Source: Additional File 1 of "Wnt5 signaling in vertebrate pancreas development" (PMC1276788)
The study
The authors use living zebrafish embryos to follow insulin-expressing cells during early development of the endocrine pancreas, and test what the ligand Wnt-5 and the receptor Frizzled-2 do in it, using morpholinos in zebrafish and Wnt5a knockout mice.

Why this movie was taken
It is the uninjected, wild-type reference for comparison with embryos injected with fz-2 morpholino. The embryo carries an insulin:GFP transgene, so green marks cells in which the insulin promoter is active; other tissue is unlabelled. It is a single-panel fluorescence view on a compound microscope, dorsal, with anterior to the left according to the figure made from this movie. The embryo was dechorionated and embedded in low-melting agarose at about the 14-somite stage. The methods give one image per minute for 4-6 hours; the caption describes the period from around the 14-somite stage to 24 hours post-fertilization. No clock or scale bar is visible in the frames supplied.

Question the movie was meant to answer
How do the number, position and arrangement of the GFP-positive cells change, if at all, over this period in a normal embryo?

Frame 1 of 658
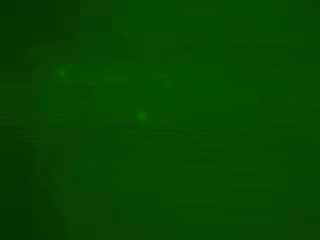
In the zebrafish embryo, the first beta cells arise within the endoderm, a thin layer lying between the yolk and the axial tissues. Other work shows that pancreatic precursors begin on both sides of the midline, that retinoic acid and Hedgehog signals help pattern them, and that insulin expression starts at mid-somite stages. The insulin-expressing cells then gather into one compact islet by about 24 hours. Wnt-5, acting through Frizzled-2, is a candidate signal for this gathering, probably through non-canonical control of cell movement. This uninjected embryo supplies the normal course against which loss of Frizzled-2 can be judged.

At the start, the embryo has no recognisable islet. Insulin:GFP is weak and confined to a few separate spots: two clearer ones, set apart along the body axis and from side to side, and fainter ones between their lateral levels, slightly posterior to the second. That fits cells that have only recently switched on the insulin promoter, since GFP must fold and accumulate before it shows. The spots barely exceed the diffuse glow, probably yolk autofluorescence and out-of-focus light, so dimmer cells could be missed. Nor is every spot certainly a beta cell; the isolated anterior one needs following before it is counted.

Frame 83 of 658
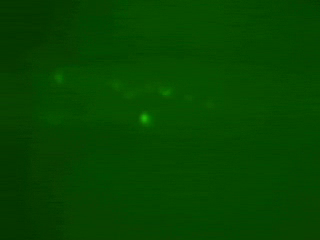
More endodermal cells are becoming visible as insulin-expressing cells, but they have not gathered into an islet. The cell set apart to one side has brightened steadily and is now the strongest. Opposite it, weak signals have resolved into a loose, oblique row along the body axis, including two faint spots at its posterior end that were not apparent at the start. This staggered appearance probably reflects different times of insulin promoter activation. Because GFP is stable and accumulates, a dim cell may be a recent starter or simply lie out of focus. No division can be followed, so new expression is the simpler explanation for the rising count.

The row has drifted toward the bright cell, narrowing the gap slightly. Much of that shift is shared by the anterior spot, so tissue movement or embryo drift may contribute, and active migration is not yet demonstrated. The anterior spot persists, still isolated, with little gain in signal; its identity remains open.

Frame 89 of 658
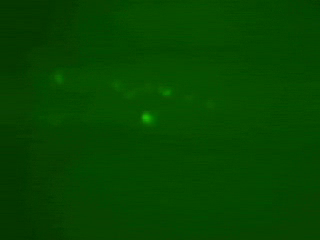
The strongest insulin-expressing cell is now changing shape or position on its own, the first sign here of behaviour that whole-embryo drift cannot explain. Its signal, nearly round before, broadens toward the posterior and its centre shifts slightly the same way, while the anterior spot and the loose row opposite hold their places. A cell extending and shifting within the endoderm would look like this. So would a dimmer neighbour lighting up against its posterior side, or a tilt in depth, and a compound microscope cannot separate these. The shift is only a fraction of a cell width, mostly along the body axis, so it hardly closes the gap to the row and does not yet show directed convergence.

The row cells gain no clear signal and none joins another, as expected over so short an interval with a reporter that accumulates slowly. The islet has not begun to form.

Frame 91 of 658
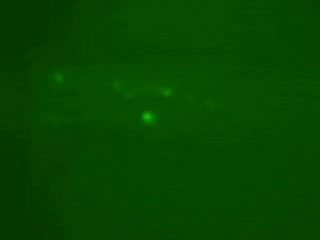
The insulin-expressing cells keep their scattered arrangement, with no new cell lighting up and no contact between cells. The brightest cell's signal still extends toward the posterior, and its bright centre is slightly fuller, but no second peak has separated from it. That gives no support to a distinct neighbour switching on beside it, though a close or overlapping cell could still be hidden. A single cell changing shape or tilting in depth remains possible.

Its centre keeps edging posteriorly, continuing the shift that the anterior spot did not share. It also moves toward the row opposite by a small fraction of a cell width, while the row cells stay almost still. That is the direction expected if the cells are to gather, but the anterior spot shifts about as far the same way, so this sideways part is within local tissue movement or measurement noise. Directed migration toward the row needs a sustained narrowing of the gap.

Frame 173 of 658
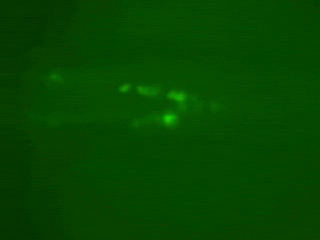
The insulin-expressing cells are beginning to converge, though they have not yet formed an islet. The brightest cell has moved steadily toward the posterior, about twice as far as the bright members of the row opposite, while the anterior spot slipped slightly the other way. Drift of the whole embryo therefore cannot explain it, and the small posterior shift I noted first was probably its start. The cell is closing on the row's posterior bright member mainly along the body axis; the side-to-side gap has hardly narrowed. Active migration is likely, but uneven stretching of the endoderm could also carry it.

More cells probably now express insulin: weak signal has appeared between the two sides and anterior to the brightest cell. The latter could instead be a trailing process, though its far end keeps pace like a neighbour. Row cells have brightened and elongated along the axis, and scattered spots in mid-row have consolidated into one patch, perhaps cells making contact. Together they outline a V narrowing posteriorly. The anterior spot gains no signal and remains apart, making its beta-cell identity less likely.

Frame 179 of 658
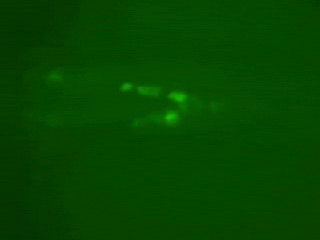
The two sides continue to converge, and the side-to-side gap that had hardly changed now narrows slightly. The brightest insulin-expressing cell moves a fraction of its width posteriorly and toward the row's posterior member, which itself barely moves. The anterior spot and the faint posterior one stay put, so drift of the whole embryo is unlikely. The front cell of the row also edges posteriorly toward the nearly stationary mid-row patch, so the row is probably compacting along its length as well.

The brightest cell's round core becomes oblique and less intense. This fits a cell changing shape as it moves, though a tilt in depth or change of focus would look the same. The weak signal at its anterior side grows broader, but its far end now lags behind. That weakens my earlier point that the far end keeps pace, and reopens the choice between a stretched trailing process and a separate, slower neighbour. The weak signal between the two sides still does not show that cells have joined.

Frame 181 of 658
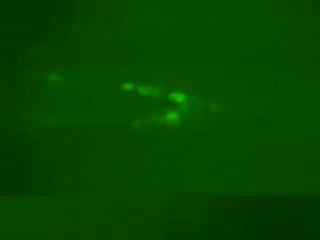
The insulin-expressing cells keep their V-shaped arrangement over these two frames: no cell lights up, is lost or joins another. Convergence evidently proceeds too slowly to show over so short an interval. The brightest cell and the front cell of the row edge posteriorly by a small fraction of a cell width while the anterior spot stays put. This agrees with the earlier trend but is too small to count as a new step. The background darkens abruptly along a straight edge, away from the cells, which is an imaging change and not a loss of insulin:GFP.

The mid-row patch now looks uneven, with a stronger anterior part and a weaker posterior one, so it probably still contains at least two cells. My earlier suggestion that its spots had consolidated was too firm, because image smoothing could have blended close neighbours. Whether those cells touch remains unknown. The weak signal between the two sides is unchanged, so they are still not clearly joined.

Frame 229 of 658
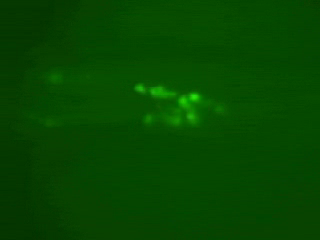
The insulin-expressing cells are compacting as they shift posteriorly, though the islet is still open. Both sides move while the far anterior spot stays fixed. The formerly brightest cell travels furthest and draws level with the row's posterior member, and the faint posterior cell moves least, so the group shortens. The anterior ends of the V also close toward each other, whereas the gap at its apex hardly narrows. Active migration and local endoderm movement could both contribute.

The row's posterior member possibly divides. It shortens from an elongated body to a nearly round one, brightens, then stretches obliquely and resolves within a few frames into two similarly bright peaks that move apart. Rounding just before a quick split is what mitosis would produce, but two overlapping cells sliding apart could look similar. Other work finds that most early beta cells marked at 24-30 hours remain undivided for days (PMC5610262), which does not exclude division this early. The weak signal anterior to the formerly brightest cell sharpens into separate bodies, so the trailing-process idea is probably wrong: these look like later-expressing neighbours. The mid-row patch tapers posteriorly, perhaps a cell elongating toward the pair. Weak signal bridges the two sides, but contact remains unproven.

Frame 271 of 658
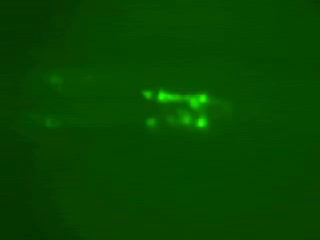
The insulin-expressing cells are rearranging into two nearly parallel rows rather than closing into an islet. The front of the original row swings toward the opposite side, while the formerly brightest cell moves posteriorly and slightly outward. The V's open end therefore narrows and its apex widens. Neither side shortens, and the formerly brightest cell's row lengthens, so the compaction I described earlier has not continued. The nearly fixed anterior spot argues against simple embryo drift. Cells may be migrating within endoderm that is also extending along the body axis.

The mid-row patch becomes a compact body with a thin posterior extension that gradually reaches the pair, probably a protrusion helping to make contact, though two aligned cells could look the same. The pair's two peaks move slightly closer, so they do not simply go on sliding apart as they might if they were only passing each other, and whether they are daughters remains unproven. The formerly brightest cell rounds up and brightens, from GFP accumulation or better focus. The weak bridge near the apex thins, making contact between sides less likely for now.

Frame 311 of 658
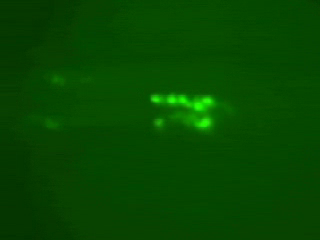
The insulin-expressing cells have resumed compacting, and both rows now shorten. Their front and middle cells travel posteriorly at least four times as far as the faint anterior signals, which shift slightly the same way, so drift explains only a small part of the movement. The posterior cells advance least, and the others close up behind them. The original row also moves toward the opposite side, modestly narrowing the gap, including at the apex. Active migration or convergence of the surrounding endoderm could do this.

The thin extension I called a probable protrusion now looks more like a second, elongated cell: a separate body emerges within it, rounds up and draws closer to the mid-row cell. Division is possible, but no rounding mother cell precedes it. A thin link to the posterior pair remains. In the other row, weakly expressing cells blur into a band reaching the posterior cell, whose signal broadens anteriorly, probably because neighbours overlap or press against it. The two sides are still not one islet.

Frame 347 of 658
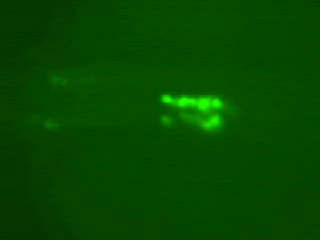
The insulin-expressing cells now move posteriorly largely as one group. Their posterior members, which lagged before, travel almost as far as the front cells, while the faint anterior signals stay nearly fixed. Overall shortening is therefore small, and much of this step could be endoderm carrying the cells along with any active migration.

Within the original row, cells are rearranging. The inner member of the posterior pair advances least and shifts outward into line, while the mid-row cells close up on it. This turns the oblique pair into a straighter chain, perhaps by intercalation. The front cell briefly draws out an anterior taper that then shortens, and ends with a thin link to the mid-row cells, consistent with a trailing edge retracting as the cell moves.

Across the midline the gap narrows modestly. The opposite posterior signal elongates obliquely, either one cell changing shape or two overlapping. Its front cell stays separate, and a dimmer strip still divides the two rows.

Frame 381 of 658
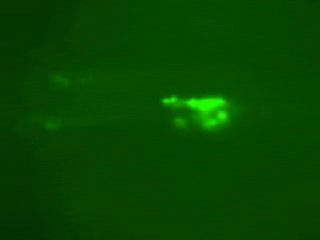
The front cell of the original row probably divides. It rounds up and brightens, elongates obliquely, then within about four frames resolves into two smaller bodies that move apart along the axis. Rounding before splitting is what mitosis would produce, and the two bodies together carry about as much GFP signal as the one before them. The row's posterior member earlier rounded and split in the same order. Overlapping cells separating, or a dying cell fragmenting, could still look similar.

Behind this pair, the mid-row and posterior cells pack into one continuous wedge that bulges toward the midline. Its front end moves posteriorly while the new pair lags, so the row breaks into a compact mass and stragglers. Across the midline, the dim front cell travels posteriorly much further than its posterior neighbours. The oblique posterior signal resolves into two bodies, favouring two overlapping cells, and the posterior one shifts toward the wedge. The dark space between the rows largely fills with weak signal, so an islet is probably beginning to coalesce, though out-of-focus light leaves true contact unproven.

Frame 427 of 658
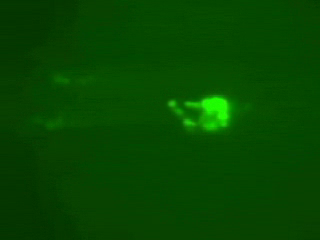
The two sides are now joining at their posterior end, so a compact islet is taking shape. The original row's wedge shortens by about a third into a block, mainly because its front cells close up on a posterior edge that barely moves. Its posterior corner then merges with the nearly stationary bright cell across the midline, forming continuous signal around a dimmer centre. That centre may hold weakly expressing or insulin-negative cells, or lie out of focus; contact is now likely, though glow could still hide a narrow gap.

The stragglers are being gathered in. The posterior member of the probable daughter pair leaves its sister, stretches along the axis and reaches the block, as a migrating or pulled cell would. Both members survive, making fragmentation of a dying cell less likely. The opposite front cell brightens, advances and finally extends toward the cluster. A faint body appears between these stragglers, probably a newly expressing cell or one entering focus. The far anterior signals hardly move.

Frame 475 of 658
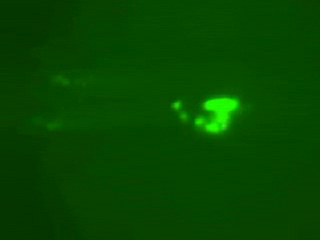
The insulin-expressing cells are consolidating into one connected cluster, but it is still hook-shaped and open toward the anterior. The stretched member of the probable daughter pair steadily shortens and is absorbed into the original row's block, as a cell retracting its rear while it joins would do. That block now pushes posteriorly, approaching the faint posterior cell and ending its earlier near-standstill, while the bottom of the opposite side barely moves.

The connection across the midline brightens and thickens, making contact more likely, though the two sides come no closer overall. The dim centre gives way to this bridge and an anterior notch. Its weak cells have probably shifted into the bridge or brightened, so a lasting insulin-negative core now looks less likely.

The opposite straggler rounds up and closes on the cluster, outpacing the other sister and the faint body behind it. The far anterior signals stay put, so these unequal movements are not embryo drift. Saturated GFP prevents counting cells within the mass.

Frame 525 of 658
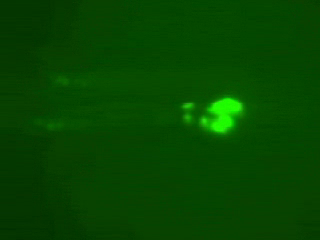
The insulin-expressing cells are rounding into a compact two-lobed islet, replacing the open hook. The original row's block loses its elongated shape and becomes domed, while the bottom of the opposite side, nearly stationary before, now advances about twice as far as the block's posterior edge and folds into the bridge. The anterior notch narrows to a cleft. Cells maximising contact with one another, through adhesion and cortical tension, would round up a cluster this way, though surrounding tissue could also compress it. The faint posterior cell is no longer distinct; it has probably been reached by the block or hidden in its glow.

The remaining sister migrates fastest, drawing level with the faint body beside it and gaining on the cluster. It first stretches obliquely, then along the body axis, as its sister did before joining. Its dimming probably reflects thinning or a depth change. The opposite straggler only keeps pace with the cluster, so its earlier closing has stalled. The far anterior signals remain fixed.

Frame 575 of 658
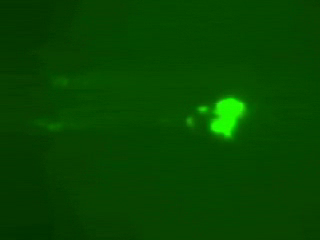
The islet gains the opposite straggler, whose stall proves temporary. This cell first extends toward its lobe, then merges into the lobe's anterior end, so its separate signal disappears within the mass while still bright, which argues against loss. The original row's block retracts its anterior taper while its posterior edge advances only slightly. The bridge thickens and the cleft shrinks to a shallow notch, as expected if cells on the two sides are enlarging their shared contacts.

Rounding is not uniform, however. After taking in the straggler, the opposite lobe grows a corner pointing away from the midline. A cell there may be bulging or being squeezed outward as neighbours rearrange; the sharp tip the corner finally shows follows the edges of image blocks, so it is not good evidence for a cell process.

The remaining sister moves several times as far as the block's posterior edge, overtaking the faint body, which hardly advances. Such different speeds in neighbours favour active migration over simple carriage by endoderm. A barely detectable signal appears anterior to them, possibly a late-expressing cell.

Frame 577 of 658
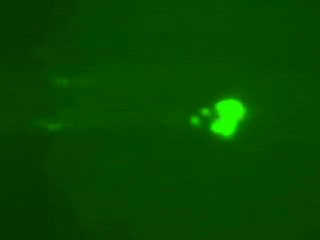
The islet keeps its connected, bean-shaped form, and its two stragglers appear closer to it and to each other. The whole change falls within one step of at most two frames, followed by stillness, so it probably reflects a skipped interval or a refocus, not a sudden burst of migration. The far anterior signals stay fixed, so the embryo as a whole did not jump.

The formerly faint body advances about a quarter of the way to the opposite lobe, rounds up and nearly doubles its total signal, matching the remaining sister's peak. The sister loses about a quarter of its total signal and its elongation, and shifts toward the midline. Opposite brightness changes this fast fit altered depth or focus; GFP cannot accumulate or vanish that quickly. A skipped interval would also let both cells really move, and the new positions persist. Both cells remain separate from the islet.

The opposite lobe keeps its outer corner, and only the sharp tip goes, so the corner probably belongs to the islet's shape while the tip did not. Because the faint body's real path is hidden in this step, its speed here is no guide to how it moves.

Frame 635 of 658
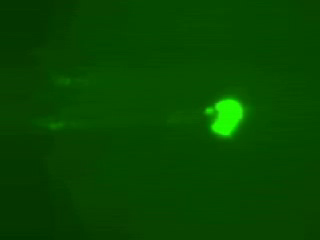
The islet takes in another insulin-expressing cell, leaving only one clear straggler. The formerly faint body hardly moves at first, then speeds toward the opposite lobe. There it dims, shows briefly as a small projection, and is smoothed into the lobe's outline. This sequence suggests joining rather than loss, although its dimming at arrival could reflect a change of depth. It travels more than twice as far as the remaining sister while the islet barely moves, so active migration again seems likelier than endoderm carrying these cells equally.

The sister lingers, then closes on the original row's block and stretches toward it, perhaps making first contact. The islet stops advancing posteriorly while its anterior notch becomes shallower, so late change is now mostly recruitment and packing. A very weak anterior signal becomes slightly clearer, possibly another late-expressing cell.

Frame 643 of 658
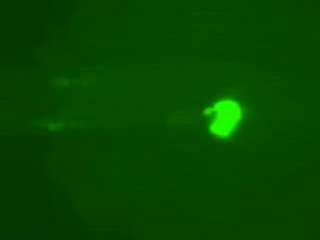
The last clear straggler, the remaining sister cell, now links to the islet. A narrow gap still separates it from the original row's block at first, then a thin connection closes it almost at once. This connection persists and thickens over the following frames, which makes the first contact I suggested more likely, though overlap in depth remains possible.

The cell reaches across without its body moving closer: its far end keeps its distance from the islet while its signal becomes an oblique strand toward the block. A cell that extends a process and attaches before pulling up its rear would look like this, and its sister also stretched before shortening into the block. The far end dims slightly, perhaps as cell contents shift toward the contact or the cell tilts, but its rear has not yet retracted.

The islet keeps its bean shape. Its slight anterior shift is shared by the far anterior signals, so it is embryo drift.

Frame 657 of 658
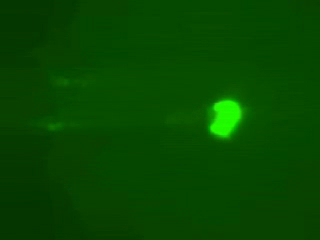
The last clear straggler completes its entry, leaving the bright insulin-expressing cells in one islet. Its far end, which had not followed before, now pulls in: the strand first thins and shortens, then becomes a broad wedge on the original row's block, and finally a blunt corner of it. The islet and far anterior signals stay put, so the cell closes the distance itself. Contraction of its rear, anchored by adhesion at the front, probably drives this, as its sister's stretch and shortening suggested. The quick sequence supports the attachment I inferred earlier. A faint glow left in the notch means part of the cell could instead have tilted out of focus.

The islet remains bean-shaped with a shallow anterior notch, so gathering is nearly complete but rounding is not. The normal course is thus scattered onset, two rows, posterior joining, then recruitment of stragglers. The very weak anterior signal remains outside, and its identity, like the final cell count, stays unresolved.

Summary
Endocrine precursors in the zebrafish endoderm switch on insulin at different times, then gather into one islet, probably by active migration combined with movement of the surrounding endoderm. I give times as frame numbers, because no clock is shown and 658 frames do not match one image per minute for 4–6 hours.

At frame 1 a few weak, scattered insulin:GFP signals are visible. By frames 173–179 more cells express the reporter and form a V on either side of the midline. The cells then shift posteriorly and rearrange into two near-parallel rows (frames 271–347). The rows pack closer and join at their posterior end by about frame 427, making a hook that rounds into two lobes by frame 525. Other work also finds that the two stripes of pancreatic precursors come together from the posterior end (PMC3726459). The islet then almost stops advancing and takes in stragglers one at a time (frames 525–657), ending bean-shaped with a shallow anterior notch. Increased adhesion and cortical tension probably drive this late compaction, but neither is labelled here.

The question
The movie answers position and arrangement clearly, and number only partly. In this normal embryo, GFP-positive cells go from scattered (frame 1) to a V (frame 179), two rows (frame 347), two joined lobes with three separate cells anterior to them (frame 525), and one islet (frame 657). The group also ends well posterior to where it began, by about one and a half final islet lengths from frame 181, while the far anterior signals stay nearly fixed. Visible cells clearly increase early on, probably mainly through new insulin expression, with one or two likely divisions. GFP accumulation and focus also affect which cells can be seen, and saturation prevents a final count. In the companion fz-2 morphant movie, the cells instead end strung out in a long arc along the body axis, with no compact islet. One embryo of each kind cannot show normal variation, and this movie alone does not test Wnt-5 or Frizzled-2.

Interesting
1. The cells travel posteriorly much further than they converge on the midline, then nearly stop once joined (frames 179–525, then 525–657). Endoderm extension may carry them, with migration added. I am confident of the displacement but not its cause. Tracking insulin-positive cells against labelled neighbouring endoderm and somites would separate the two.

2. Late stragglers stretch toward the islet, attach, then pull in their rear (frames 427–475 and 635–657). The islet may attract or anchor them. In later zebrafish secondary islets, thin processes between endocrine cells broaden as the cells come together (PMC5818004). I am moderately sure of the sequence here; focus changes could mimic parts of it. Membrane and actin reporters in confocal stacks, with mosaic cadherin or myosin inhibition and islet ablation, would test it.

3. Some insulin-expressing cells may still divide. One rounds up and splits within about four frames (369–373), its total signal conserved, and both products later join the islet. Another rounds and splits in the same order at frames 215–229. My confidence is moderate for the first and low for the second, because overlapping cells could separate similarly. Most early beta cells marked at 24–30 hours stay undivided for days (PMC5610262), so any such division may end early. A histone reporter with single-cell lineage tracking, plus phospho-histone H3 staining, would decide.

